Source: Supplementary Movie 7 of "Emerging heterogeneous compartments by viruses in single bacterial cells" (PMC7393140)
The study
The authors use live-cell and fixed-cell fluorescence imaging to follow where phage DNA, phage transcripts, capsids, host replication resources and bacterial DNA are located inside individual infected E. coli cells.

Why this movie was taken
It is one of several example cells filmed to follow phage DNA and a bacterial chromosome site together. The E. coli (strain LZ1643, from MG1655) carries a lacO array at attB, marked by LacI-EYFP (yellow). The infecting phage (λLZ1629) carries a tetO array bound by TetR-mCherry (red, replicated phage DNA; unbound TetR also gives diffuse red) and a D-mTurquoise2 capsid protein fusion (blue), the lytic reporter. Four panels show the same cell over phase contrast: merge, attB, replicated DNA, capsid. The cell is on an agarose pad at 30 °C. Images were acquired every 5 min; the movie has more frames than this, for a reason not stated. The printed clock runs from 3 to 108 min. The scale bar length is not stated for the movie.

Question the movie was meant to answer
How are phage DNA, capsid signal and the bacterial attB site arranged in an infected cell, and does this arrangement change over time?

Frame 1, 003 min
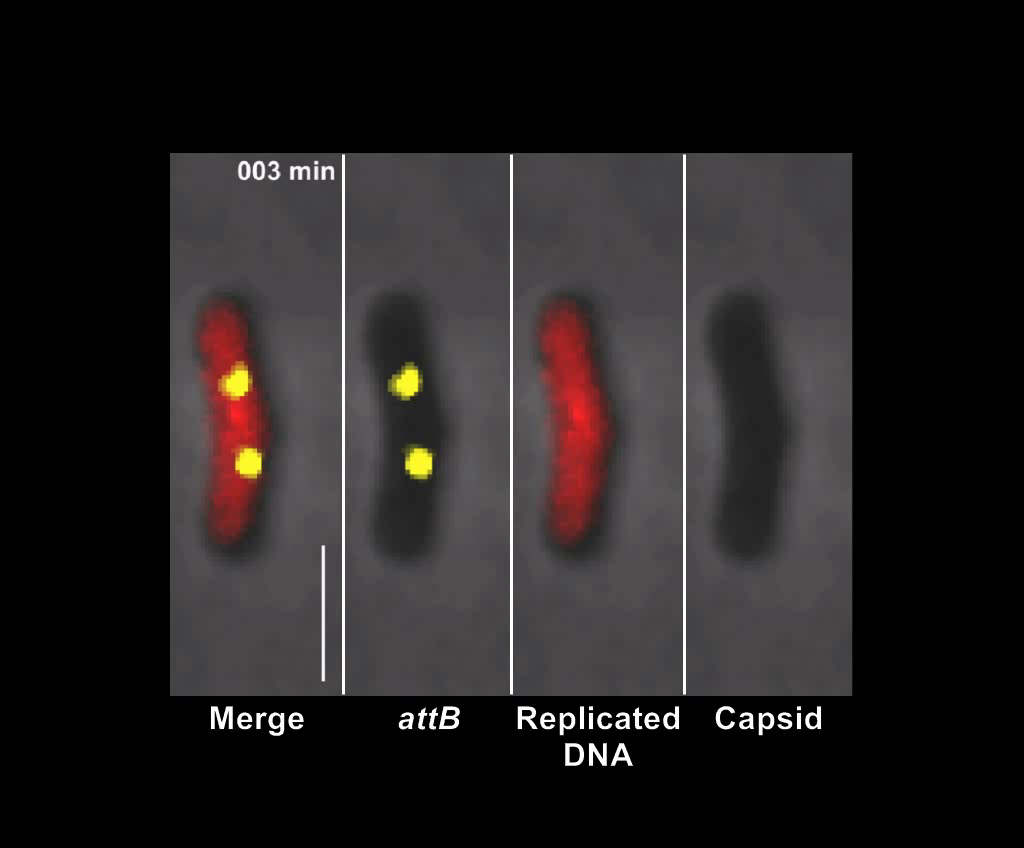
The system is one E. coli cell at the start of a lambda infection, with host chromosome and phage sharing one cytoplasm. Lambda injects linear DNA that circularizes and is copied largely by borrowed host replication machinery. The infection then goes one of two ways: in lysis, Q-dependent late genes make heads, including the decoration protein D, and the cell bursts; in lysogeny, CI silences the phage and integrase inserts it at attB. The movie asks where the phage DNA accumulates, whether capsid protein appears beside it, and where attB lies relative to both.

At 3 min the host chromosome has already duplicated its attB region: LacI-EYFP marks two separated sites flanking midcell, as in a growing cell preparing to divide. One focus is slightly irregular, perhaps from locus motion or newly copied sisters. TetR-mCherry fills the cytoplasm, so most of it is probably unbound and there is no distinct cluster of replicated phage DNA. A modest enrichment at midcell, between the attB sites, could be an early tetO-bound genome, but also uneven free TetR. D-mTurquoise2 is undetectable, as expected before late gene expression, so the frame cannot yet tell lysis from lysogeny.

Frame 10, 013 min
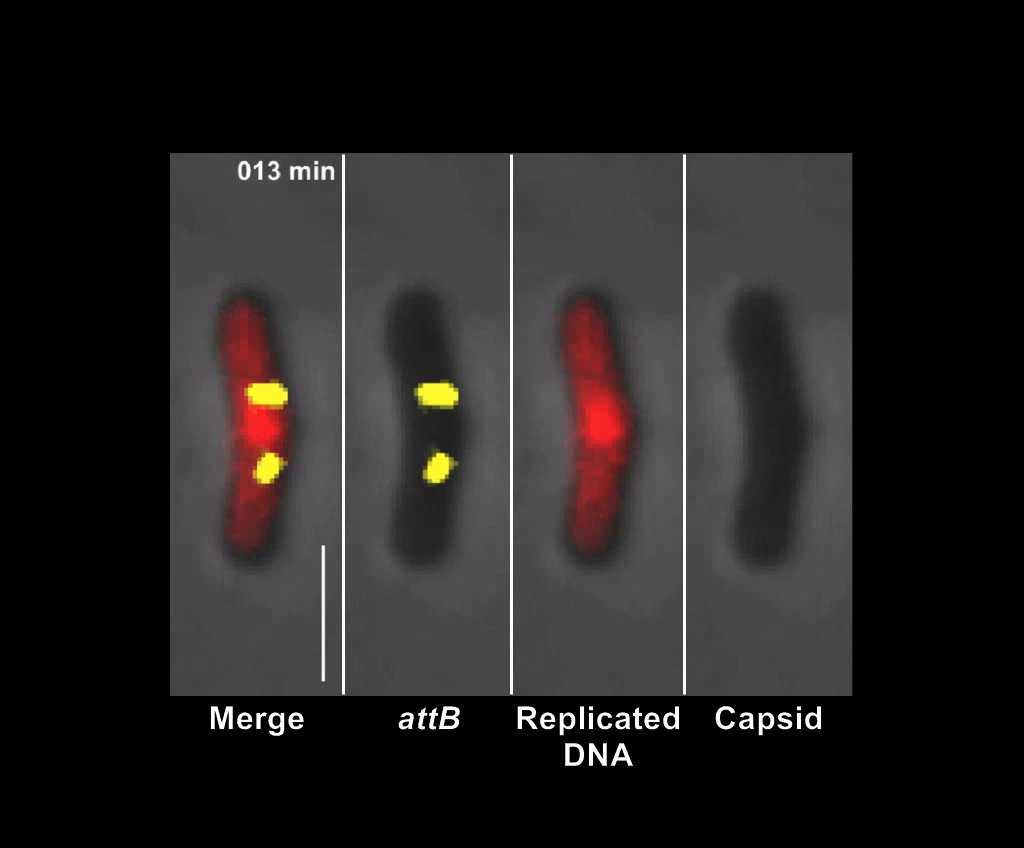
The phage has begun copying its genome in one confined place. The weak midcell TetR-mCherry enrichment sharpens by 8 min and is a compact bright cluster by 13 min, while the signal toward both poles fades. Each new genome brings another tetO array, so free TetR is probably being drawn onto the growing DNA pool; bleaching could dim the poles but would not brighten midcell. This favours the earlier reading of the enrichment as early phage DNA. Replication probably stays local because new copies diffuse slowly through the crowded, nucleoid-filled cytoplasm and remain near their replication machinery.

The attB sites still flank the cluster, without clear overlap. Their foci change shape and orientation, and one now stretches across the cell's width, perhaps from locus motion or unresolved sister copies. D-mTurquoise2 remains undetectable, so there is no sign yet of late gene expression; replication alone does not settle the infection's fate.

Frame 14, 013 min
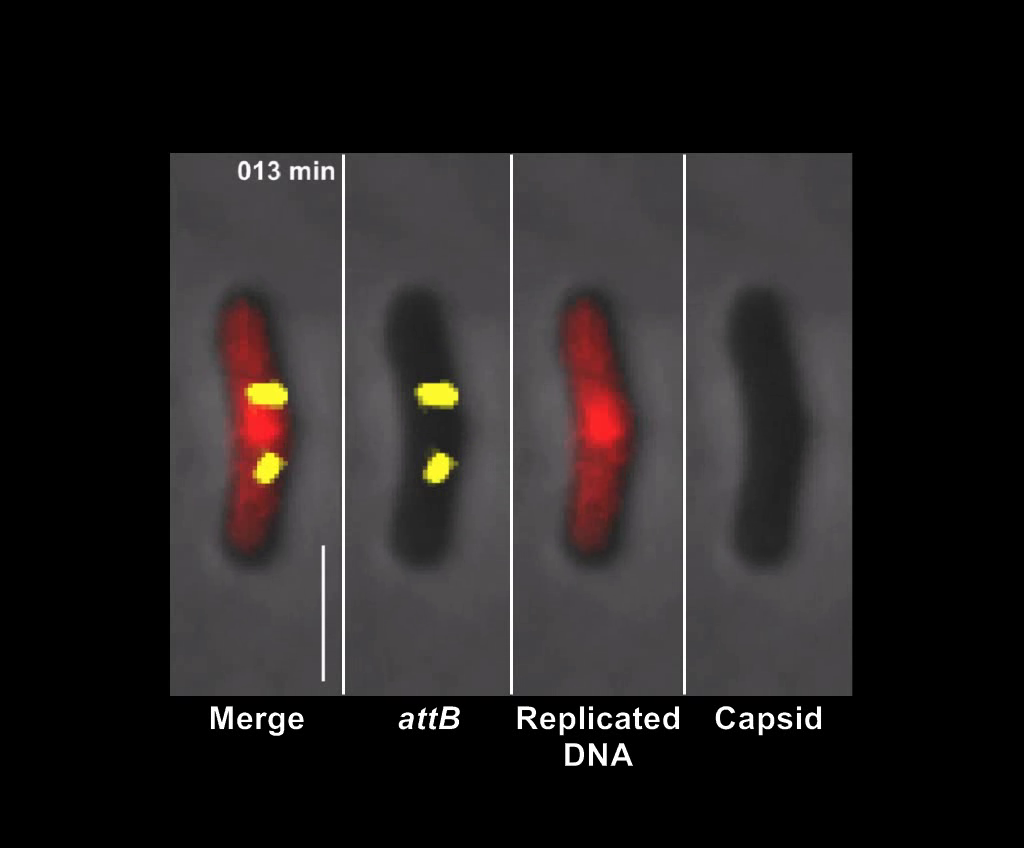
The infected cell shows no biological change here: the clock stays at 13 min, and the TetR-mCherry cluster, both attB foci and the empty D-mTurquoise2 channel are the same. With images taken every 5 min, this is almost certainly one acquisition shown again, so the stillness does not mean that phage replication paused or that the attB loci stopped moving. The state remains one midcell pool of replicated phage DNA between two attB sites, with no detectable capsid protein and the infection's fate still open.

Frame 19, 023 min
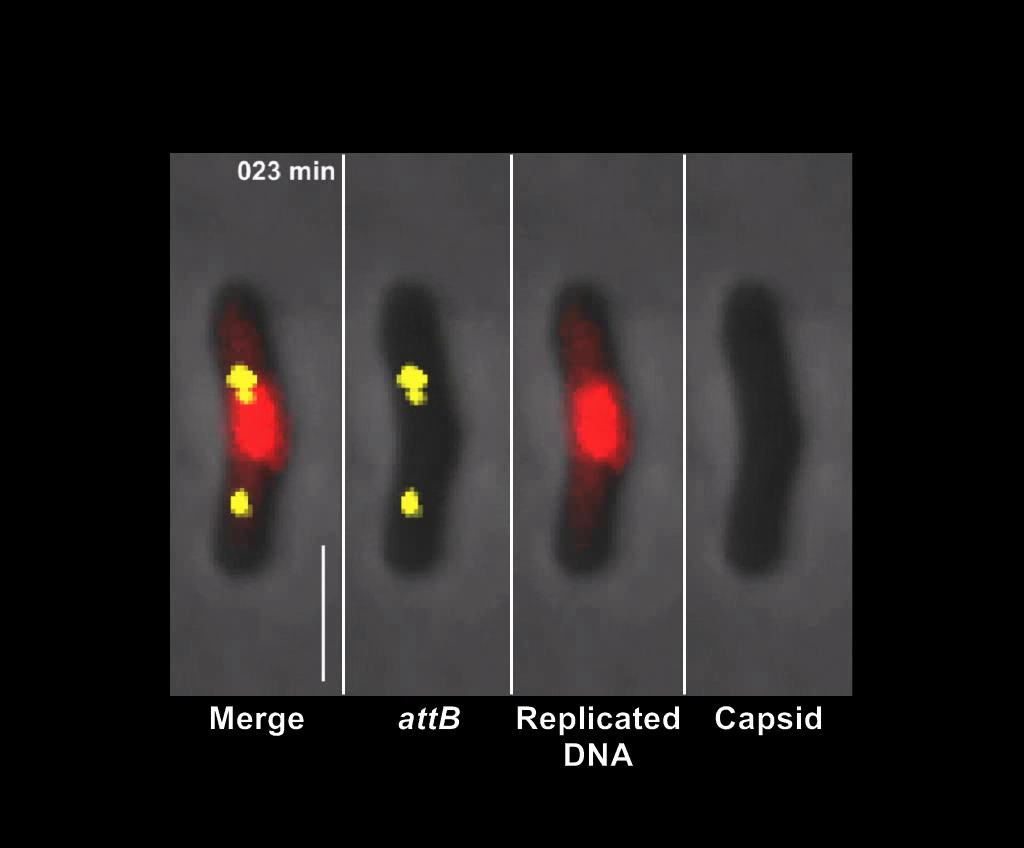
The phage DNA pool is expanding quickly while staying in one place. The TetR-mCherry cluster enlarges by 18 min and by 23 min fills most of midcell, while the cytoplasm toward both poles becomes much dimmer. This fits continued replication, with each new tetO array titrating free TetR. The brightness therefore cannot be read as a copy count: free TetR is running low, and the signal looks saturated.

The host attB sites move apart, mostly because the site on one side travels toward its pole. Their separation grows by more than half while the cell lengthens only slightly, so elongation cannot explain it. Ongoing chromosome segregation could, or the growing phage pool may be displacing the nucleoid; this cell cannot separate the two. The other attB site stays at the pool's edge and now looks two-lobed, possibly newly copied sisters. Edge contact does not show integration. D-mTurquoise2 is still undetectable, so late gene expression remains unseen.

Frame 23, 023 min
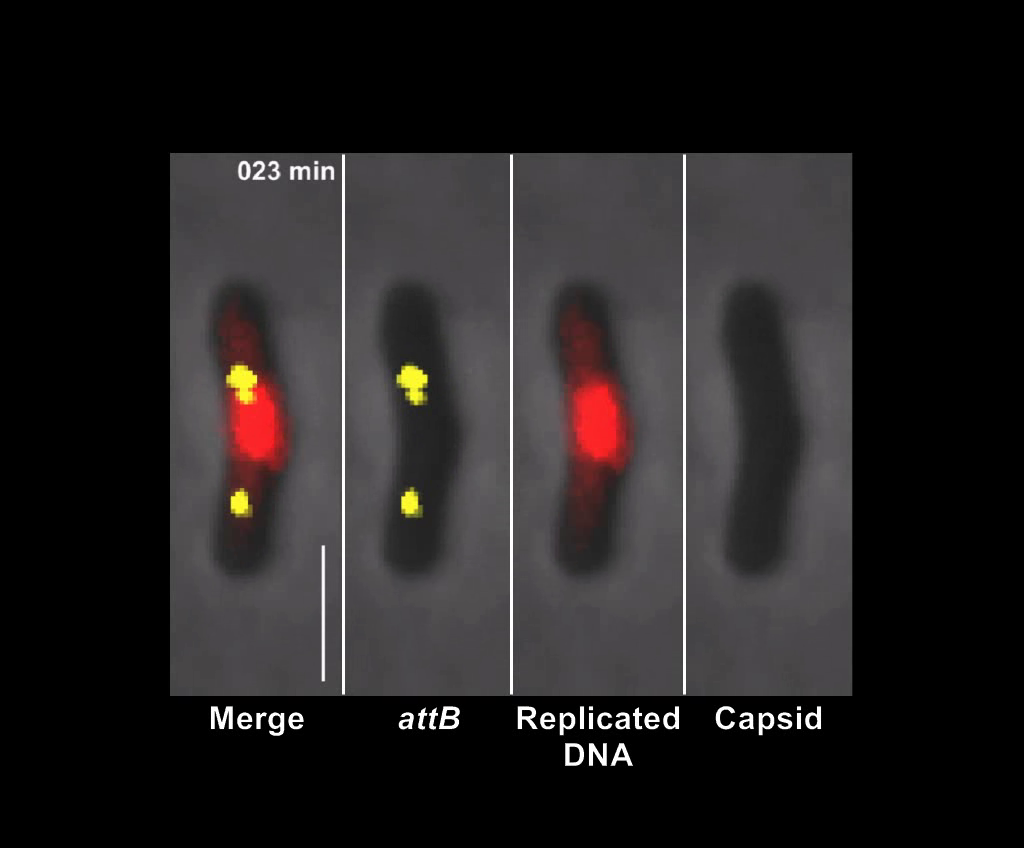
The infected cell shows no biological change here: the clock stays at 23 min, and the TetR-mCherry pool, both attB sites and the empty D-mTurquoise2 channel match the previous frame. This is again almost certainly one 5-min acquisition held on screen, so it says nothing about whether phage replication or attB movement slowed.

The state remains one large pool of replicated phage DNA at midcell, with a two-lobed attB site at its edge and the other attB site well clear of it toward the opposite pole. No capsid protein is detectable. That absence does not yet favour lysogeny, because late genes switch on only after Q has accumulated, and the fluorescent fusion also needs time to fold and mature before it can be seen.

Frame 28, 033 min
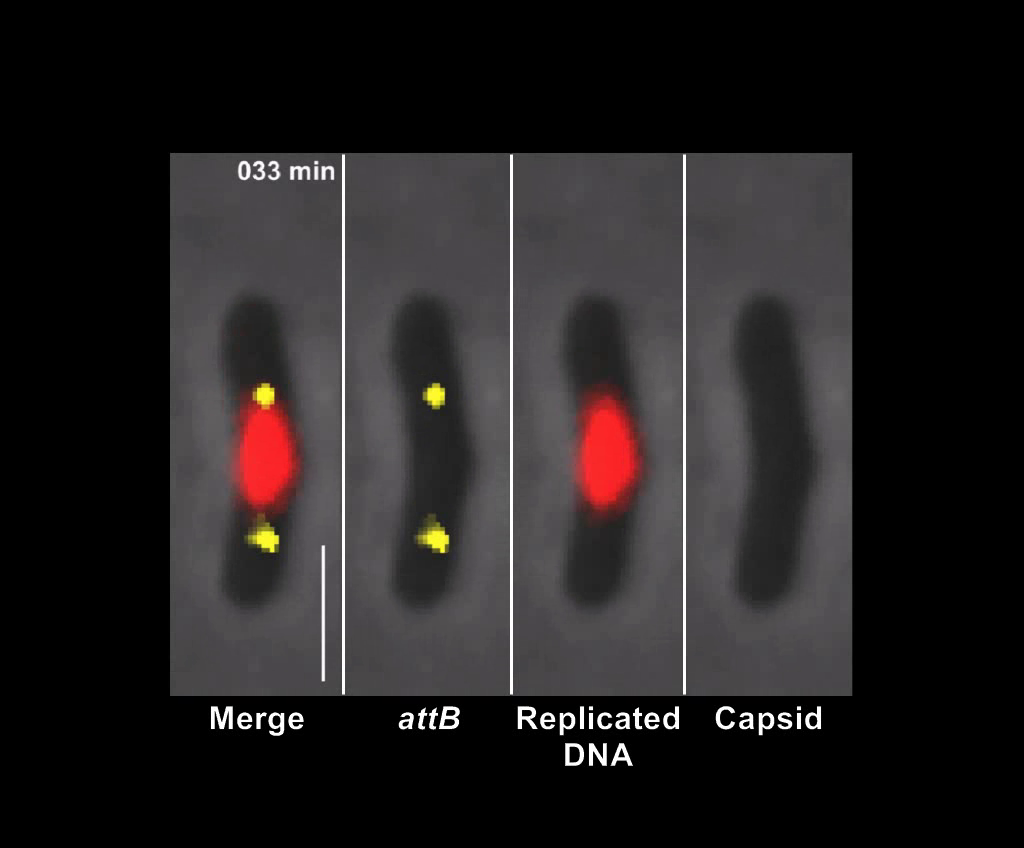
The phage DNA pool keeps growing and has drawn in nearly all visible TetR. The TetR-mCherry cluster lengthens along the cell axis and spans much of midcell, while the polar cytoplasm falls to almost nothing by 33 min. With little free TetR left, further replication would add tetO arrays that share the same reporter, so signal area and brightness now probably underreport new copies.

The host attB sites remain outside the pool's core, one at each end. Their separation barely changes by 28 min, then widens by 33 min, proportionally more than the cell's modest elongation. Segregation or displacement of the nucleoid by the pool could still explain this. One site crosses the cell's width along the pool's edge and ends as a single compact focus, weakening the earlier suggestion that its two lobes were new sisters; motion is likelier. D-mTurquoise2 remains undetectable, so the infection's fate is still open.

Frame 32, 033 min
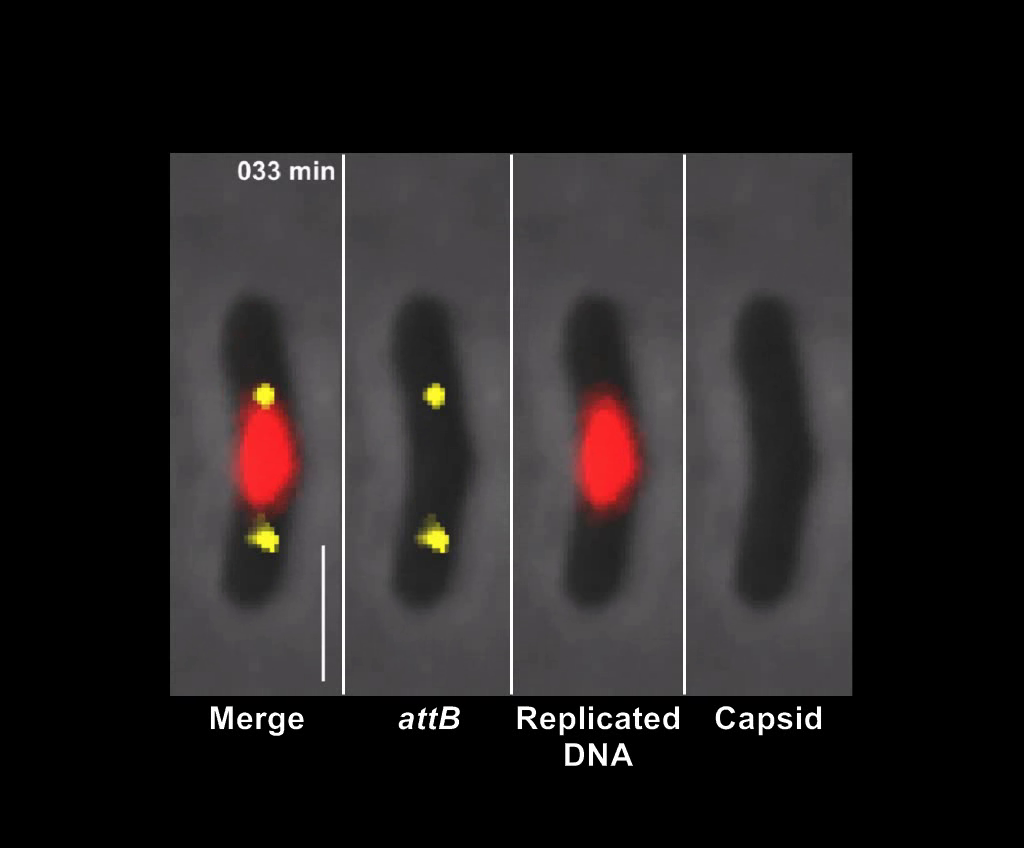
The infected cell shows no biological change here: the clock stays at 33 min, and the TetR-mCherry pool, both attB foci and the empty D-mTurquoise2 channel are the same. This is almost certainly one acquisition held on screen, so it gives no information about replication rate or attB movement.

The held state does show that the cell has no visible constriction at midcell, although its attB sites are well separated and the phage pool lies between them. An uninfected cell with segregated chromosomes would usually go on to divide there. Lambda's Kil protein is known to block FtsZ assembly, and DNA lying across midcell can also hinder septation, so either could be delaying division. The cell may also simply not have reached that stage, and this movie does not show FtsZ. The infection's fate remains open.

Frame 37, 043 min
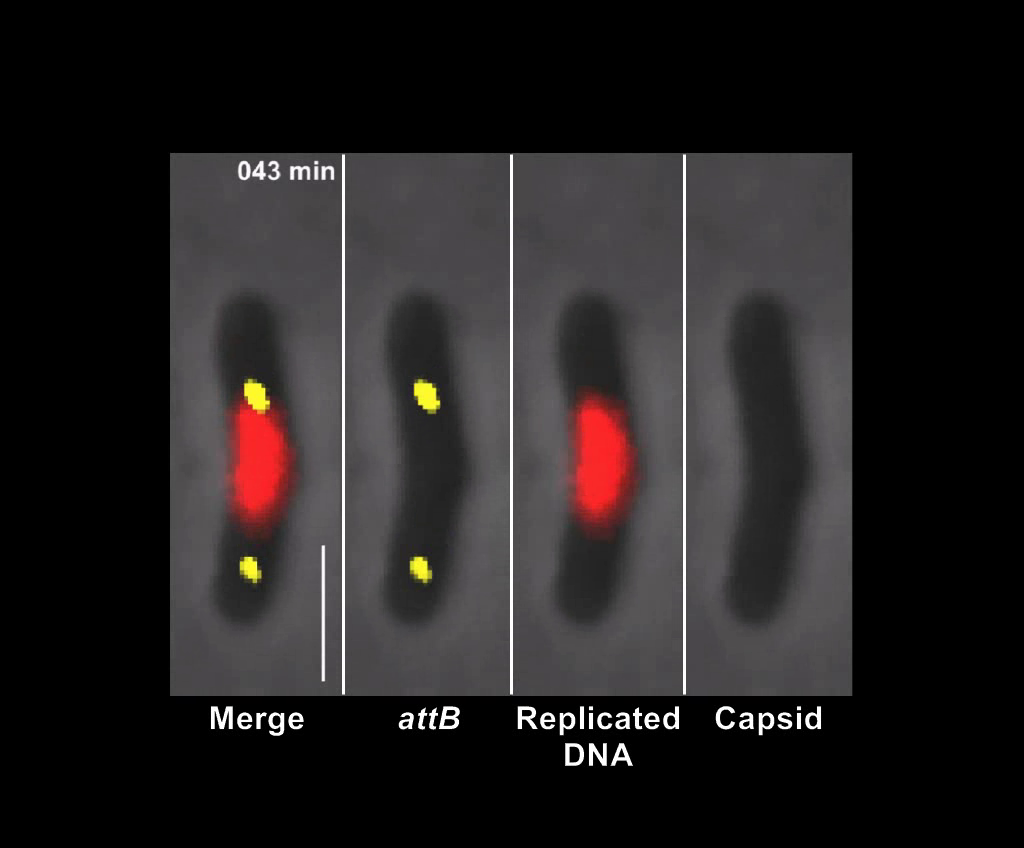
The phage DNA pool stays in its midcell territory while one host attB site is carried farther toward its pole. The attB sites separate by about a fifth while the cell lengthens only around 5%, and nearly all the movement belongs to that one site. It now lies clear of the TetR-mCherry pool, having moved farther than the pool's edge advanced. Direct pushing on the locus is therefore unlikely to be the whole cause; segregation, or displacement of the wider nucleoid, still fits.

The other attB site keeps its distance from its pole and overlaps the pool's edge by 43 min. This could be projection or true contact, and is not evidence of integration.

The pool extends slightly along the cell, but its brightest core stops widening and is narrower at 43 than at 38 min. Limited TetR, bleaching or DNA rearrangement could explain this, so it does not show that replication stopped. The cell still elongates without constricting, and D-mTurquoise2 remains undetectable.

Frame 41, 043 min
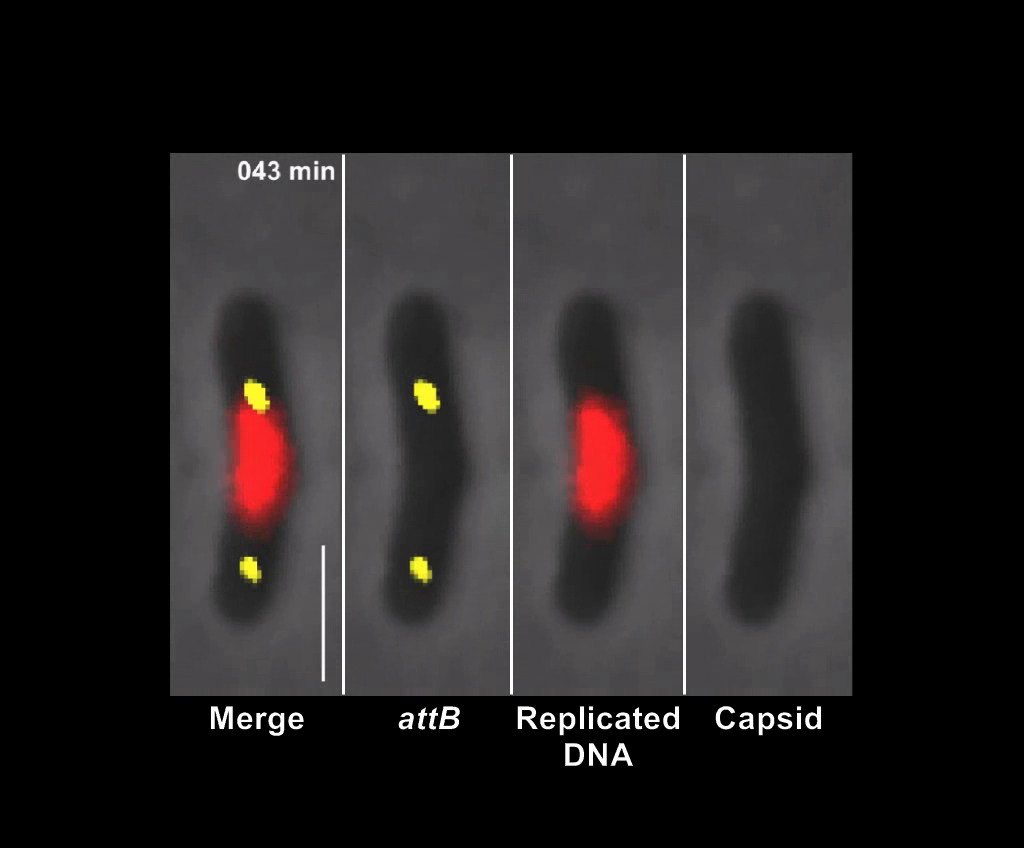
The infected cell shows no biological change here: the clock stays at 43 min, and the TetR-mCherry pool, both attB foci and the empty D-mTurquoise2 channel are the same. This is almost certainly one acquisition held on screen, so it cannot show whether replication or attB movement slowed.

The held state does show how well confined the phage DNA remains, about 30 min after the cluster first became compact. The pool spans a little under half the cell's length, and both polar regions lack visible TetR-mCherry. The host nucleoid, itself unlabelled here, probably helps hold the pool in place along with crowding and slow DNA diffusion. The attB sites are placed unequally, one close to its pole and the other at the pool's edge, so the host chromosome copies are not arranged symmetrically around the phage DNA. Without detectable capsid protein, the infection's fate is still open.

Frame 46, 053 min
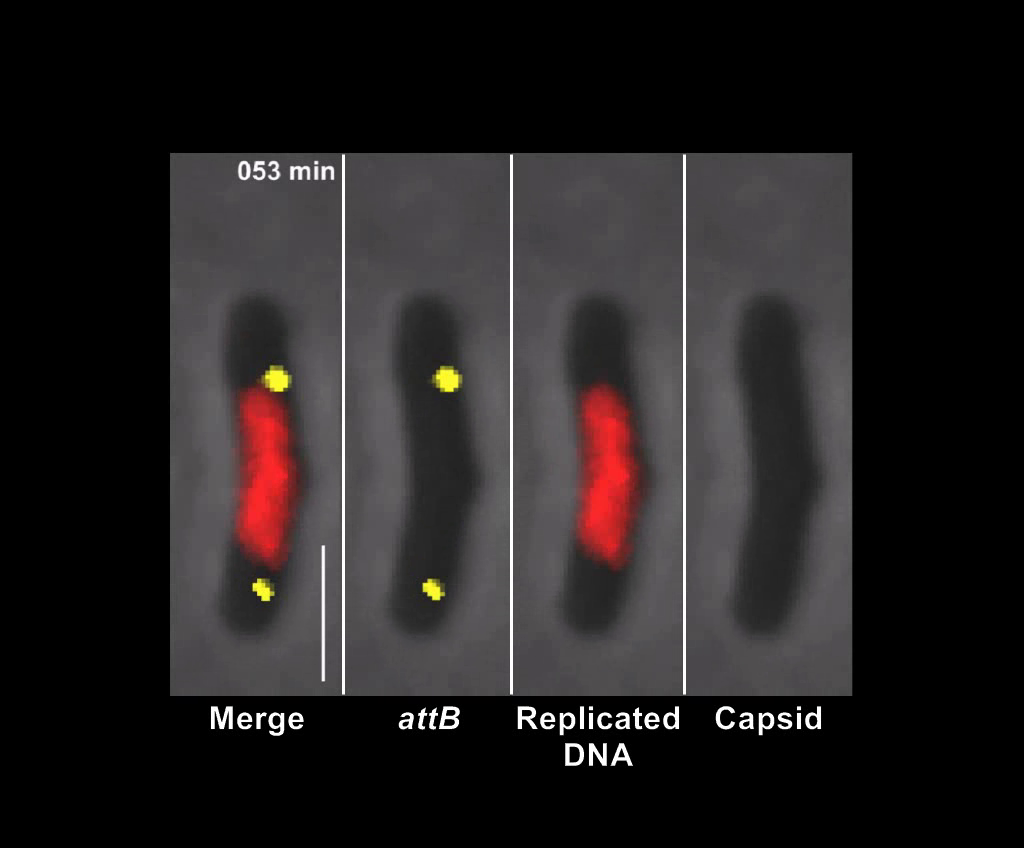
The phage DNA pool resumes spreading along the cell, through both 48 and 53 min, so the narrower core at 43 min did not mark an end to expansion. The TetR-mCherry territory lengthens by more than a quarter while the cell grows only about 4%, and now spans roughly half its length. Its signal becomes patchy and less saturated by 53 min. Limited TetR shared among more tetO arrays, or over a larger volume, would do this; bleaching may contribute, and the patches could be locally denser DNA.

The attB site that had overlapped the pool's edge shifts toward the side of the cell, then poleward, ending just beyond the pool. This weakens the case for stable contact. The opposite site moves less than the advancing pool, so their gap narrows. The two sites are now about 63% of the cell's length apart; in the study's growing, non-lytic cell of the same strain they stayed within about 45% before it constricted. Ordinary segregation alone therefore explains this poorly, and displacement of host DNA by the expanding pool fits better. D-mTurquoise2 is still undetectable, leaving the infection's fate open.

